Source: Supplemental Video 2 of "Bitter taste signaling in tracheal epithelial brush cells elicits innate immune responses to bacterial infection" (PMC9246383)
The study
The authors give mice bitter substances or bacterial products through the trachea and test what brush cells, which are taste-receptor-bearing cells of the tracheal epithelium, do in early airway defence.

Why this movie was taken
To look at neutrophils in the wall of the trachea in a living mouse. Urethane-anaesthetised, intubated and ventilated mice were imaged by in vivo 2-photon microscopy in the lamina propria, before and 30 min after one inhalation of denatonium (a bitter substance) or vehicle. This movie is labelled denatonium; the matching figure used 20 mM. It is probably the recording after inhalation, but the file does not say so. Green: neutrophils (GFP reporter mice, lys-eGFP knock-in, called Ly6G-GFP in the paper). Blue: second harmonic generation (SHG), collagen fibres. Blood vessels, red in the matching figure, are not listed in the labels here. Single panel, 20 frames; printed clock 0:00 to 4:45, probably min:s, so about 15 s per frame. Scale bar 50 µm.

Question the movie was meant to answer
Where are neutrophils in the tracheal wall of a denatonium-treated mouse, and does their number or position change during the recording?

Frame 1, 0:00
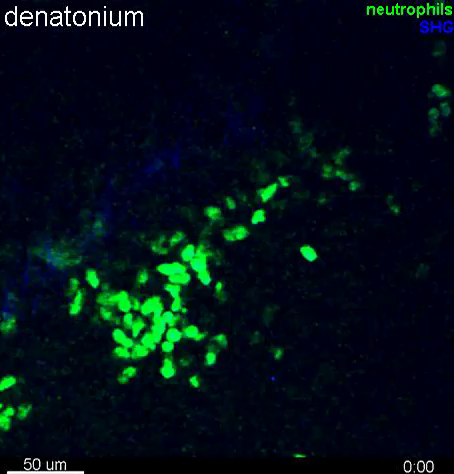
The tracheal lamina propria is the connective tissue under the airway epithelium, threaded with collagen, small vessels and sensory nerve endings. Brush cells in the overlying epithelium, not visible here, detect bitter compounds such as denatonium through taste receptors and Trpm5-dependent signalling. In other airway work, the acetylcholine they release excites nearby sensory fibres, whose peptides can make venules leaky and adhesive. Neutrophils would then roll, arrest, cross the vessel wall and crawl through the matrix. The experiment asks whether a bitter stimulus alone engages this arm of defence.

At the start, neutrophils are already in the tissue plane and very unevenly distributed. Several dozen GFP-bright cells pack into a patch nearly 100 µm across, while much of the surrounding wall holds few. Some are round and others elongated, about 10 µm long, which suggests a mix of resting or arrested and polarised cells. A looser trail leads away from the patch, perhaps along a venule, but without a vessel label I cannot tell adherent cells from emigrated ones. Collagen gives only faint SHG beside the patch. Dimmer cells may lie deeper or be monocytes or macrophages, which also express lys-eGFP. Without the baseline recording, this frame cannot show that denatonium caused the gathering.

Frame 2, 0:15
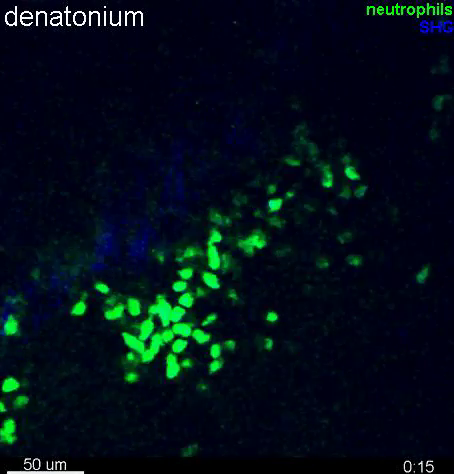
The neutrophil gathering persists, with no clear recruitment or dispersal over these 15 s. The wall moved, but unevenly: the patch shifts about 5 µm, the looser trail roughly 9 to 10 µm in the same general direction, and the brightest collagen SHG reappears 13 to 26 µm closer to the patch. Sideways motion of a rigid sheet would carry everything equally, so the ventilated wall probably tilted or stretched, bringing a different depth and other fibres into view.

Within the patch, neutrophils that looked fused now resolve as separate ovals and elongated cells, so the gathering is individual cells packed side by side. This could reflect small rearrangements or shape changes, but the new plane could produce the same effect. Neutrophils crawling in other tissues cover about 1 to 4 µm in this time, too little to separate from the wall's shift.

Outside the patch, the bright solitary neutrophil is no longer where it was, and other isolated cells appear elsewhere. Blood flow could carry unattached cells this far, but cells entering or leaving focus explain it equally well, so I would not count these as arrivals or departures.

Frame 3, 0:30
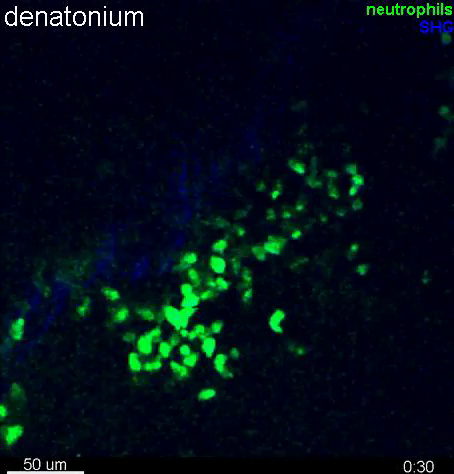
The neutrophils hold their gathering through a second interval, with no clear net gain or loss, so whatever retains them (adhesion, local chemoattractant or confinement in a vessel) probably still operates. The patch is displaced by about 5 µm and parts of the trail by up to about 11 µm, and the collagen shifts 6 to 13 µm the same way, so the wall moved once more. Some neutrophils dim while others brighten, including one just outside the patch that was faint before, as expected if the plane now cuts them at different depths.

The best candidate for real cell behaviour is the solitary neutrophil beside the patch, which goes from a round profile of about 7 µm to a crescent about 15 µm long. Neutrophils can polarise and bend around a fibre or vessel within seconds, but a new slice through an already curved cell would look the same. Inside the patch, more than half the cells keep their places relative to one another: about 22 of 37 have a counterpart within 4 µm once the shared shift is removed, against about 8 expected by chance. Most of the patch therefore looks held in place over 15 s. The rest cannot be followed, so crawling remains unproven.

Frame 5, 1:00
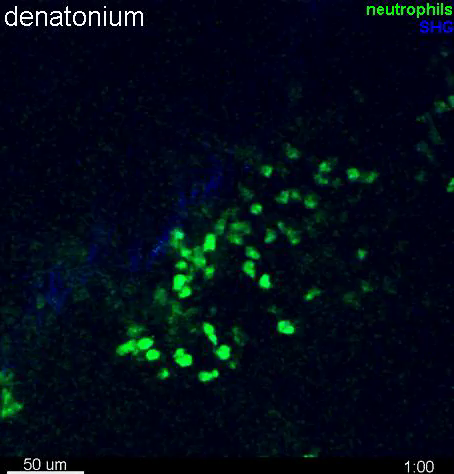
The neutrophil gathering now looks hollowed out, but the cells have probably not dispersed. The dense core persists at 0:45. By 1:00 bright neutrophils remain in a group beside the collagen and in an arc along the patch's far edge, with dim, blurred GFP between them. To clear that gap, many cells would have to move 10 to 20 µm or more in 15 s, several times faster than neutrophils usually crawl in tissue. The collagen SHG also changes to a narrower band, so the wall probably moved again, leaving core cells above or below the plane. Flow could remove loosely held cells from a vessel this fast, but no vessel label tests that.

The solitary neutrophil's shape change now looks weaker as evidence of polarisation. The crescent becomes a compact, pointed profile, then a two-lobed cell lies about 12 µm away, displaced against its neighbours' shift, so it may not be the same cell. The lower bright-cell count therefore does not establish departure.

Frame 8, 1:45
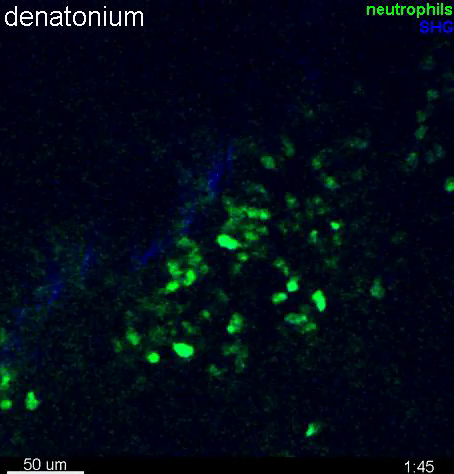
Individual neutrophils can now be followed for tens of seconds, and some appear to be held in place while others may crawl. One bright oval cell on the patch's far edge stays within about 6 µm of its starting position throughout, so it is probably adherent or sitting in the matrix rather than carried by blood. From 1:15, an elongated cell near the collagen shifts about 8 µm relative to this oval in 30 s, mostly sideways to it, so the distance between the two hardly changes. That is about 16 µm/min, plausible for neutrophil crawling and hard to explain by a uniform wall shift, though uneven stretching or mistaken identity remains possible.

The cleared centre has not refilled. Ventilation cycling the core out of plane and back therefore becomes less likely; a lasting change in depth or gradual spreading could both explain it.

Away from the patch, small dim cells keep a single-file arrangement, perhaps along a capillary, but without a vessel label this is a guess. GFP-bright cells entering from the margin may be migrating or carried in by moving tissue, so net recruitment remains unproven.

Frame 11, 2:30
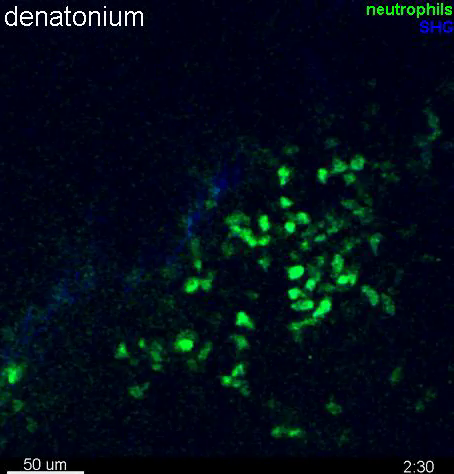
The neutrophils regroup without clear net recruitment: the gathering thins on its collagen side and fills in on the opposite side. Beside the collagen, a cluster of several cells is reduced to about two bright ones, while the far side gains a dense set of ovals and elongated cells, mostly between 2:15 and 2:30. In that last step the collagen advances only about 4 to 7 µm toward the cells, so a lateral wall shift alone cannot explain the new set. But too many cells brighten at once (about 34 to 48 in view) to have crawled in from outside within 15 s, so a tilt or depth change probably exposed neutrophils already there, perhaps alongside local crawling.

One cell near the cleared centre appears to stay within about 6 µm while its profile goes from lobed to elongated to triangular, consistent with an anchored cell remodelling its shape, although it dims midway as if leaving focus.

The crawling candidate from 1:15 now looks weaker: by 2:00 it shifts by an amount similar to the collagen, and afterwards I cannot identify it.

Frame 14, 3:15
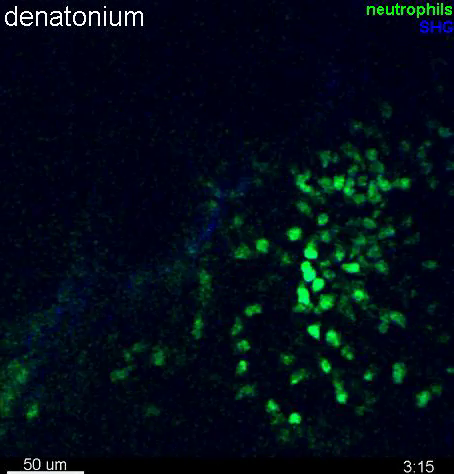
More neutrophils come into view and the gathering broadens on the side away from the collagen, but this is still not proof of recruitment. One end fills in by 2:45 to 3:00. At the opposite end, roughly a dozen cells now occupy tissue that held only a few, many of them 25 to 50 µm beyond the patch's former edge. Crawling at typical speeds covers only about 3 to 12 µm in 45 s. Bright cells near the collagen meanwhile fade and the SHG weakens, so a gradual tilt or depth drift probably revealed resident cells; delivery by blood remains possible.

A single file of four or five neutrophils keeps its line from 2:45 onward, within several micrometres, so free flow is not carrying it away. It faces a denser column of bright cells across a sparse band 30 to 40 µm wide. Neutrophils lining a venule could look like this, but that is a guess without a vessel label.

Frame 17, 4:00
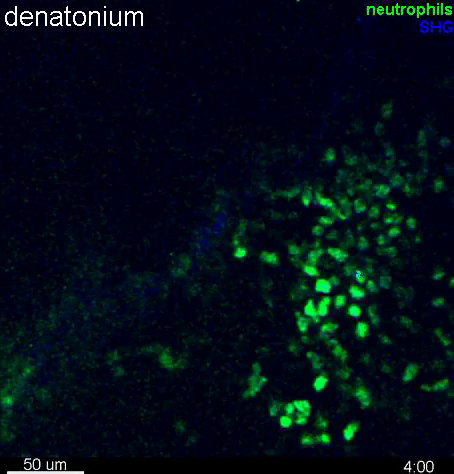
The neutrophils stay gathered while their arrangement changes locally, and at the end a tight new cluster comes into view. At 3:45 two or three cells lie at the end of the gathering farthest from the collagen; by 4:00 five or six pack together there, about 25 µm across. Neutrophils can swarm, but so many appearing in 15 s fits exposure at a new depth, or delivery by blood, better than crawling.

The best crawling candidate so far is an elongated neutrophil near the collagen side, which seems to advance about 18 µm in 45 s. Part of this is the wall: the collagen and dim cells beyond the patch shift about 4 to 7 µm the same way, and the dense core about 12 µm. Roughly 10 µm of motion of its own would remain, about 14 µm/min and ordinary for crawling, but a second cell lies close by at the start, so I may not be following one cell, and uneven stretching may contribute.

Several bright core cells keep their neighbours from 3:45 to 4:00, moving only 2 to 6 µm, as expected if held or crawling slowly. The single file I noted earlier has broken up into an irregular clump, which weakens my suggestion of a venule lining.

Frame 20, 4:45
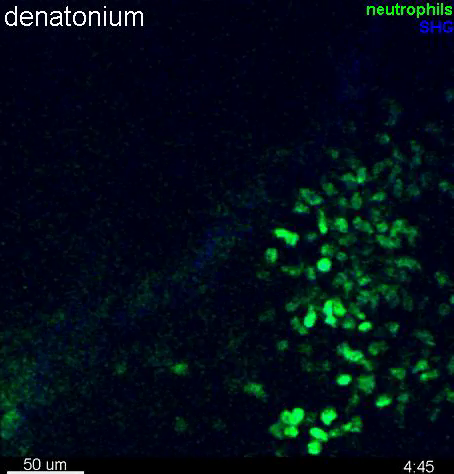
Neutrophils are still gathered in the tracheal wall at the end of the recording, with no demonstrable net recruitment or loss in this interval. The tight cluster I noted at 4:00 loosens and dims by 4:15 to 4:30, then looks compact again at 4:45, so moving focus explains it better than swarming.

Inside the patch, two adjacent bright ovals give way to a rod almost 20 µm long, then to an oval of about 12 µm. A neutrophil stretching and retracting could do this, but so could two overlapping cells. Beyond the patch, an irregular profile compacts while staying within about 5 µm, consistent with an anchored cell or small group.

In the last 15 s, a bright round neutrophil and a distant dim cell both shift 7 to 10 µm away from the collagen, while cells at the far end of the gathering hardly move. Such uneven tissue motion further weakens the earlier crawling candidates. The gathering now lies over 100 µm from where it was at 0:00, and cells cannot be followed across that change, so the movie shows that the wall holds many neutrophils at every moment but not that the same cells were retained. Attributing them to denatonium needs the baseline and matched vehicle recordings.

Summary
Brush cells sense bitter compounds. In other airway work, their acetylcholine excites sensory fibres, whose peptides make venules leaky and let neutrophils enter the wall; high doses of bitter substances can engage sensory neurons without brush cells (PMC9246375). This movie shows only the last stage: neutrophils in the wall. At 0:00, several dozen lie in a dense patch with a looser trail. Over the next 45 s, roughly half or more of the patch's cells keep their relative places, so many look held. The centre clears by 1:00. From 2:15, cells fill the side away from the collagen, and by 3:15 the original site is sparse. At 4:45, a broader gathering, with many dim cells, lies over 100 µm from the first. Crawling that far would need over 20 µm/min by nearly all cells. Instead, the wall itself drifts: from 1:45 to 4:45 the collagen advances about 30 µm the same way and its SHG fades by about half, so drift and a changing depth probably explain most of the displacement. The vehicle movie drifts similarly: one neutrophil glides about 50 µm in 4 min alongside its neighbours. The first and last gatherings may contain different cells. No crawling track, vessel crossing or swarming was established.

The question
Partly answered. Neutrophils lie in the imaged wall, clustered on one side of the collagen band, in every frame. Whether they are inside or outside vessels is unknown without a vessel label. The number in view changes: bright profiles fall from about 54 at 0:00 to about 35 at 1:15 to 2:15, then recover to 54 at 3:15 and 61 at 4:45, little above the start. Their position changes too: the gathering slides about 100 µm along the band, and its median distance from the band goes from about 65 µm at 0:00 to about 45 µm at 1:45 and 75 µm at 4:45. These changes cannot be assigned to recruitment or migration, because the collagen moves and fades as well and many cells appear within 15 s. The vehicle movie has fewer bright cells at once (roughly 10 to 20, against 22 to 57 here by the same count), which fits a denatonium effect. But this is one field each, possibly shown at different brightness and depth, with no baseline. Intubation alone can bring leukocytes into the mouse tracheal wall (PMC5429620), and airway distension by positive pressure can make them stick in tracheal venules (PMC4152173), so the movie by itself cannot assign the gathering to denatonium.

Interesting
1. Tissue beyond the collagen band stays almost free of bright neutrophils throughout. The band could border cartilage or another compartment that cells do not enter, or the curved wall may simply leave the plane there. The vehicle movie has a few bright cells in or beyond its band early on, so collagen is probably not an absolute barrier. I am confident of the pattern, but not the cause. Z-stacks with epithelial, vessel and cartilage landmarks would test it.

2. Bright and dim GFP cells intermingle, and the dim ones become more common late, as the SHG fades. That favours neutrophils at another depth, but dim cells could also be monocytes, which lys-eGFP labels too (PMC5865173), or macrophages. Confidence is low. Ly6G antibody with a monocyte or macrophage marker, plus depth-corrected intensity, would separate these.

3. Some neutrophils form lines, such as the arc at 3:15, which later breaks up. They could be lining a venule, following matrix fibres or aligned by chance. Confidence is low. A vessel dye and faster, motion-corrected volumes would show whether they are intravascular; blocking integrins would test adhesion.

